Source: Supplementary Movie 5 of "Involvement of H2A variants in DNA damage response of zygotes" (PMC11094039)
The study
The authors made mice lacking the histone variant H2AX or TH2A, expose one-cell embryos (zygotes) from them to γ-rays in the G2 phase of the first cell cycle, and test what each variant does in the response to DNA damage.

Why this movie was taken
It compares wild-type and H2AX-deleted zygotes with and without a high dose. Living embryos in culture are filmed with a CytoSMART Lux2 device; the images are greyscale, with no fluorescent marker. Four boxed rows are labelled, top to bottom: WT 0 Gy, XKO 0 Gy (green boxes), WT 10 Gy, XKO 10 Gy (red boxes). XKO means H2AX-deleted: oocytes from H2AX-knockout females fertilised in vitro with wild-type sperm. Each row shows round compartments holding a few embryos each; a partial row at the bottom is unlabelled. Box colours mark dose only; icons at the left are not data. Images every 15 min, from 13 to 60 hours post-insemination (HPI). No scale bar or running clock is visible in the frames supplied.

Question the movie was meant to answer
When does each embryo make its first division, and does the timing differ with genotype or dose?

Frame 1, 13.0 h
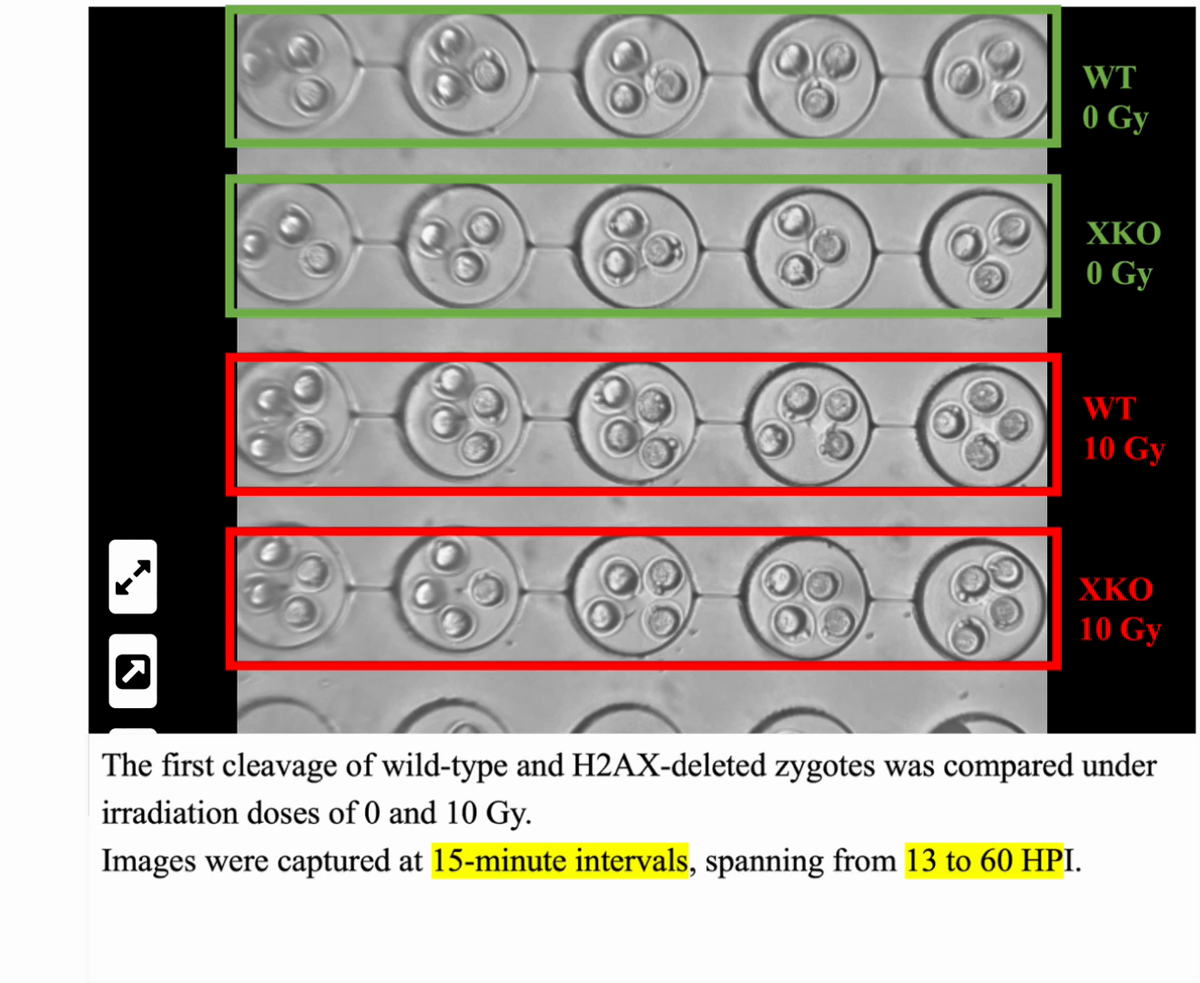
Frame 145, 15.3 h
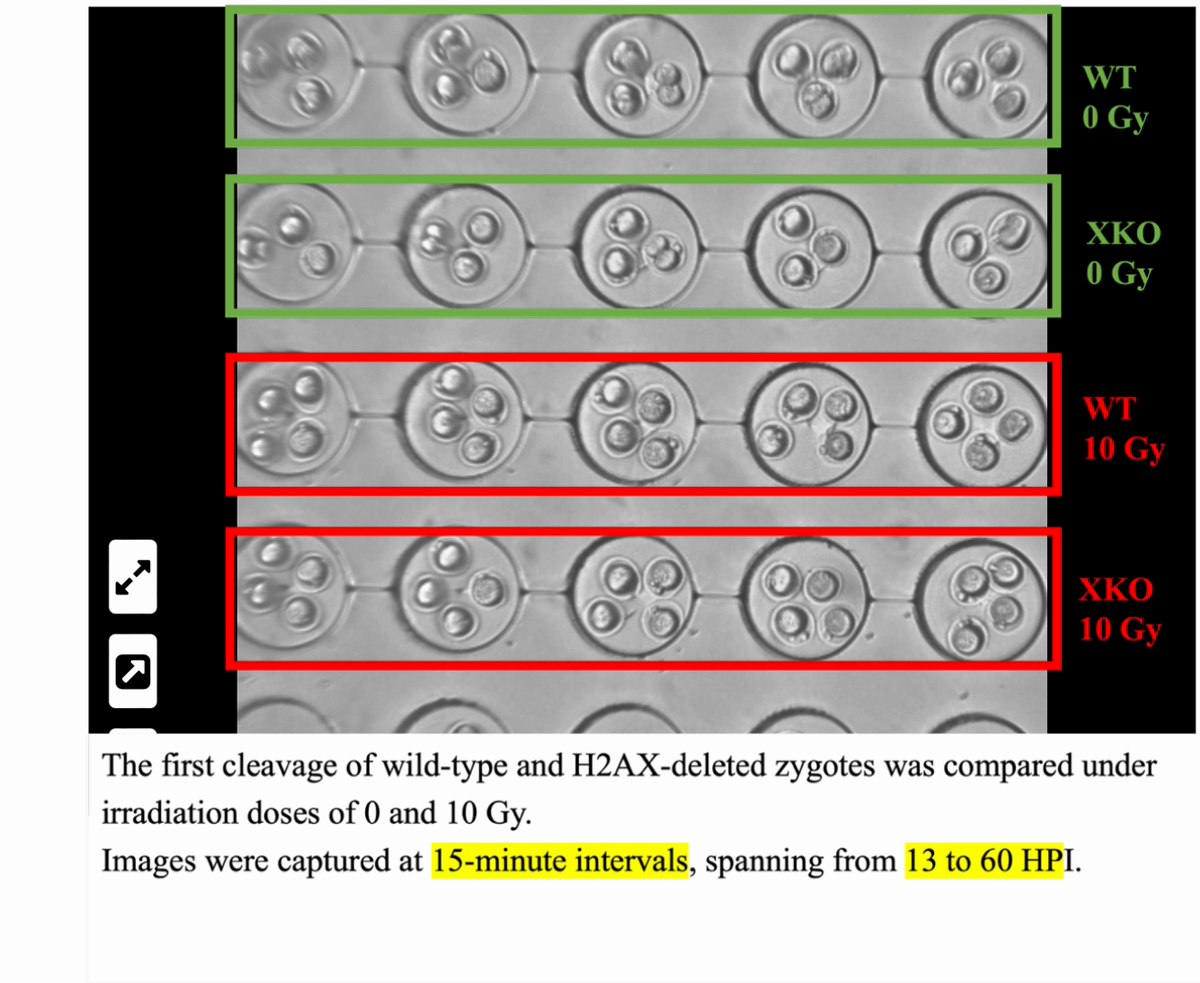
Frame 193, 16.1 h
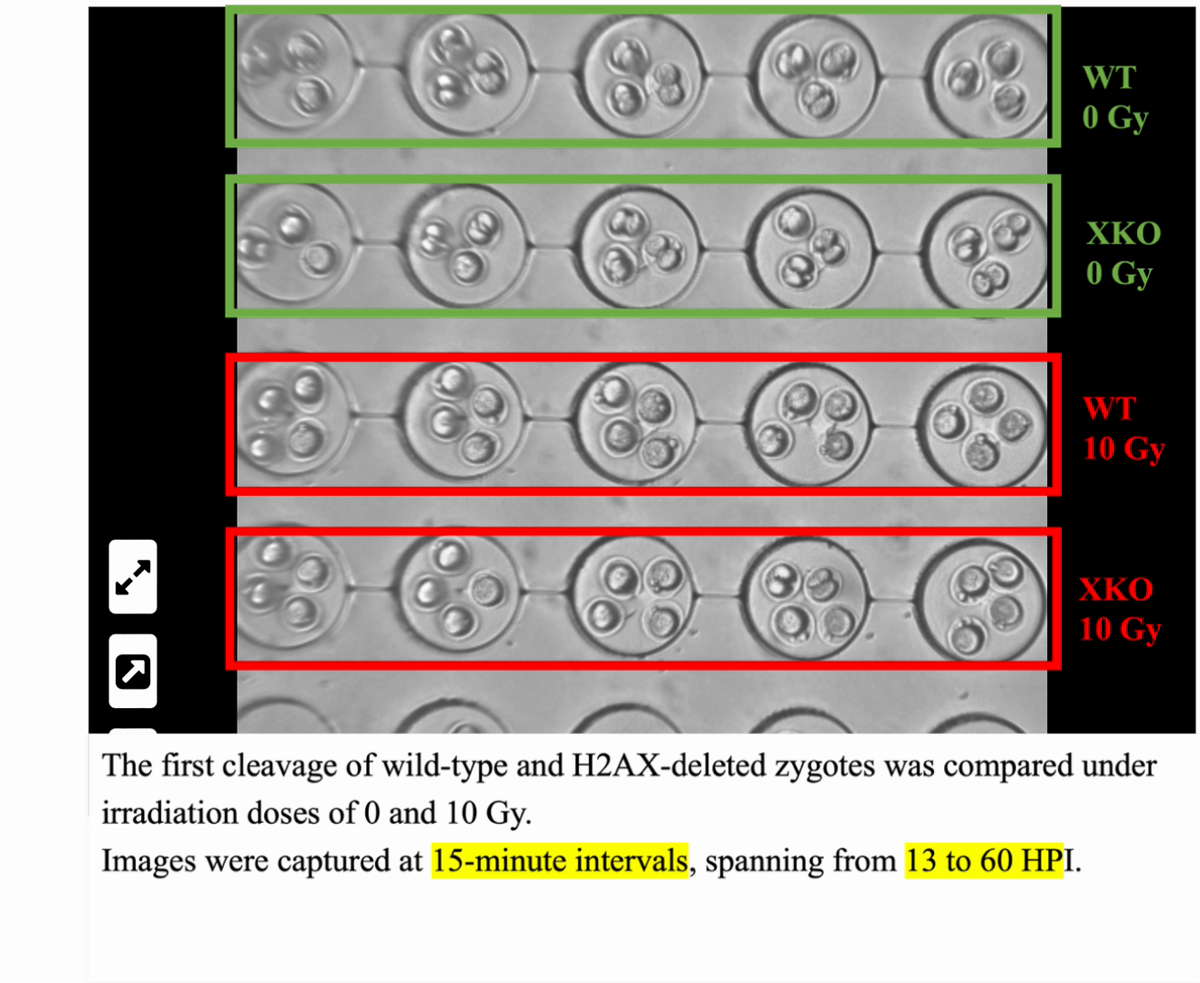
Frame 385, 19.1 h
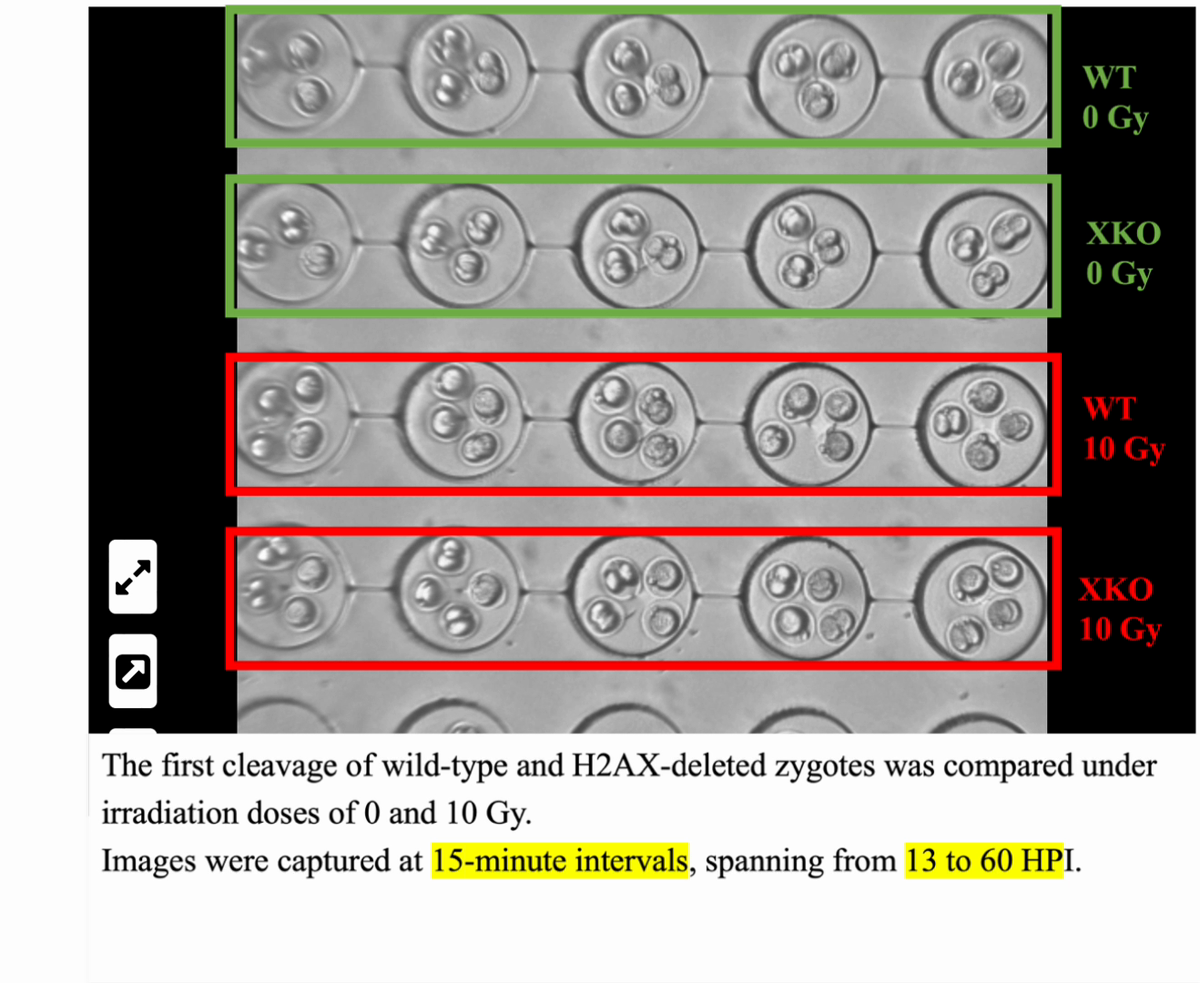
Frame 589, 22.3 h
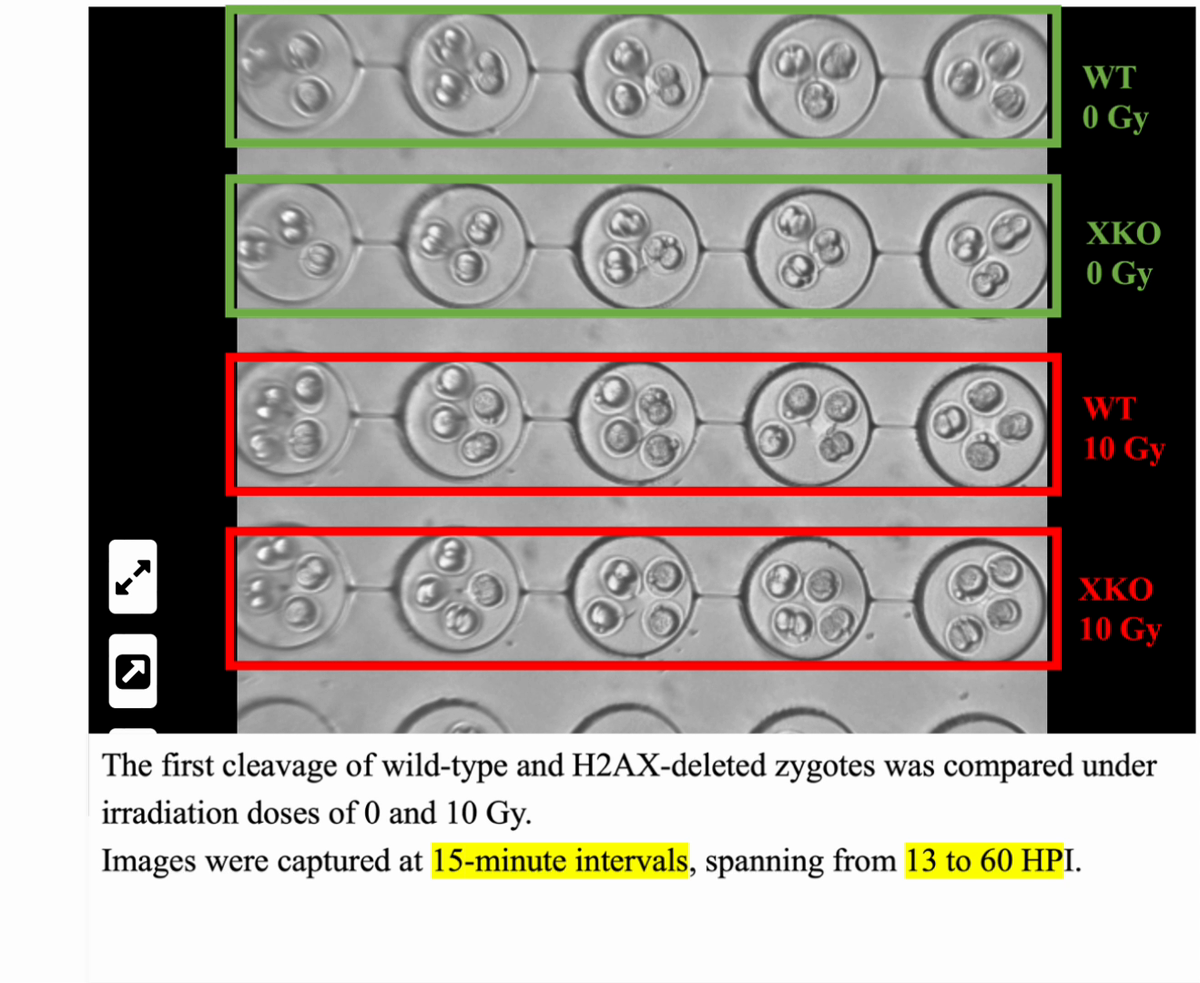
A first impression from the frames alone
After 10 Gy, H2AX-deleted zygotes leave G2 earlier and in greater number than WT, although their undamaged cycle is slower. Seen: XKO 10 Gy cleaves from about 16 h and about 11 of 20 are two-lobed by 19.1 h; WT 10 Gy starts near 18 h and has about 3 of 20. By 22.3 h the counts are about 12 and 6-7. Unirradiated XKO runs slightly behind WT, so a faster basal cycle does not explain it. Established: in other mouse cells H2AX loss impairs the G2 checkpoint mainly at low dose and largely spares it at high dose. Inference: zygotes may depend on H2AX for checkpoint maintenance even after 10 Gy. This is the movie's intended comparison, so it is important but not unexpected; counts are small and some lobed cells are ambiguous.

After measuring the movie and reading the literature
Embryos lacking H2AX divide sooner after heavy irradiation
After a high radiation dose, 10 of 20 one-cell mouse embryos lacking the histone H2AX had divided by 18 hours against 3 of 20 normal ones, which is the source paper's own stated and plotted result.

A fertilised mouse egg whose DNA is broken in G2 should wait before dividing. The tests that would explain why H2AX matters here, rescue with wild-type or S139A H2AX and direct markers of G2 exit, cannot be run on these movies, so what follows concerns timing, not cause.

I scored all 40 irradiated embryos from shuffled patches, having earlier seen the labelled rows. The early difference is there: H2AX-deleted embryos begin cleaving at 16.2 h and wild type at 17.6 h; 10 of 20 against 3 of 20 had divided by 18.1 h; log-rank permutation p=0.03. Against the wider claim, the gap is not significant from 19.1 h, and by 22.4 h it is 15 against 10 (p=0.19). Wild type was undercounted by the first reader.

The claim that the undamaged H2AX-deleted cycle is slower holds in this movie (medians about 15.9 and 15.0 h, unblinded), but not in Movie 3 or the pooled curves. It looks like a batch effect. Either way, faster basal cycling cannot explain early release.

No other movie repeats H2AX deletion at 10 Gy. At 0.5 Gy, one of one movie shows H2AX-deleted embryos dividing earlier. One of one TH2A-deleted movie at 10 Gy shows no early release.

The paper reports this fully. Its abstract, a Results heading and Fig. 3B state shortened arrest at both doses, with 67.69% of 195 against 33.60% of 247 cleaved at 20 HPI. My confidence rests mainly on those numbers. It also cites the normal high-dose arrest of somatic H2AX-deficient cells and shows pCHK2 foci failing to form. That phosphorylated H2AX holds the checkpoint through those foci remains correlative; altered chromatin mobility is a live alternative.

One wrinkle: among embryos that missed the first wave the order reverses. Nine of ten held wild-type embryos cleaved at 30-36 h and all five held H2AX-deleted ones at 38-50 h. Fig. 3B agrees by eye, but TH2A-deleted embryos also trail wild type there, so this is not clearly specific to H2AX. With five embryos, a post hoc cut and selection among those left behind, it is only a lead. It limits 'leave G2 earlier' to first-wave embryos.

Verdict: early release seen, later excess not significant here, basal-lag clause not general, and the finding is already the source paper's main message. Low interest for discovery.

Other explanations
1. Scoring noise or fragmentation counted as cleavage: for, 3 of 25 events ambiguous and some WT divisions irregular; against, 7 vs 1 at 17.6 h without them (p=0.04), and the paper pooled more than four experiments. About 3%.
2. Faster basal cycle in XKO: against, XKO 0 Gy is slower in this movie and overlapping in pooled curves. About 1%.
3. Row, focus or position effect: for, genotypes sit in fixed rows; against, Movie 3 and the pooled figure agree. About 1%.
4. As the mechanism, given a real effect: H2AX acts through chromatin looseness or H2AZ/TH2A compensation rather than phosphorylation. For, reduced mobile fraction and TH2A/H2AZ increase; not excluded. About 35%.
5. Zygotes have low gamma-H2AX, so even 10 Gy may sit in a low-signal regime, explaining the difference from somatic cells: inference only, untested, compatible with the best explanation.

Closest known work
Nearest known and opened: PMC11094039 (source paper): same finding, larger n, more than four experiments; nothing of the claimed finding is left as new. What it plots but does not discuss is the reversed order of the second wave. Its ref. 6 (somatic H2AX-deficient cells, defect only at low dose) and ref. 9 (zygotic G2 arrest after 10 Gy) are known here only as cited, not opened. Seen only as search abstracts, not opened: PMC2924841 (focus signal threshold for the G2 checkpoint after radiation; not zygotes), PMC3769350 (ATM/Chk1 G2/M arrest in mouse zygotes from peroxide-treated sperm; no H2AX deletion in the abstract), PMC7346029 (CHK2 inhibition in the first cleavage; no H2AX deletion in the abstract).

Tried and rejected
Drift as cause (0.25 px or less; rejected). Ambiguous lobed embryos as cause (early gap survives exclusion). Faster basal cycle (opposite here, equal when pooled). 'In greater number by 22.4 h' from this movie alone (15 vs 10, p=0.19; not supported). 'Undamaged cycle slower' as a general trait (not seen in Movie 3 or pooled). H2AX-specific second-wave delay (weakened by TKO in Fig. 3B). Five literature searches returned no other paper on H2AX deletion in irradiated zygotes; this covers openly licensed papers only.

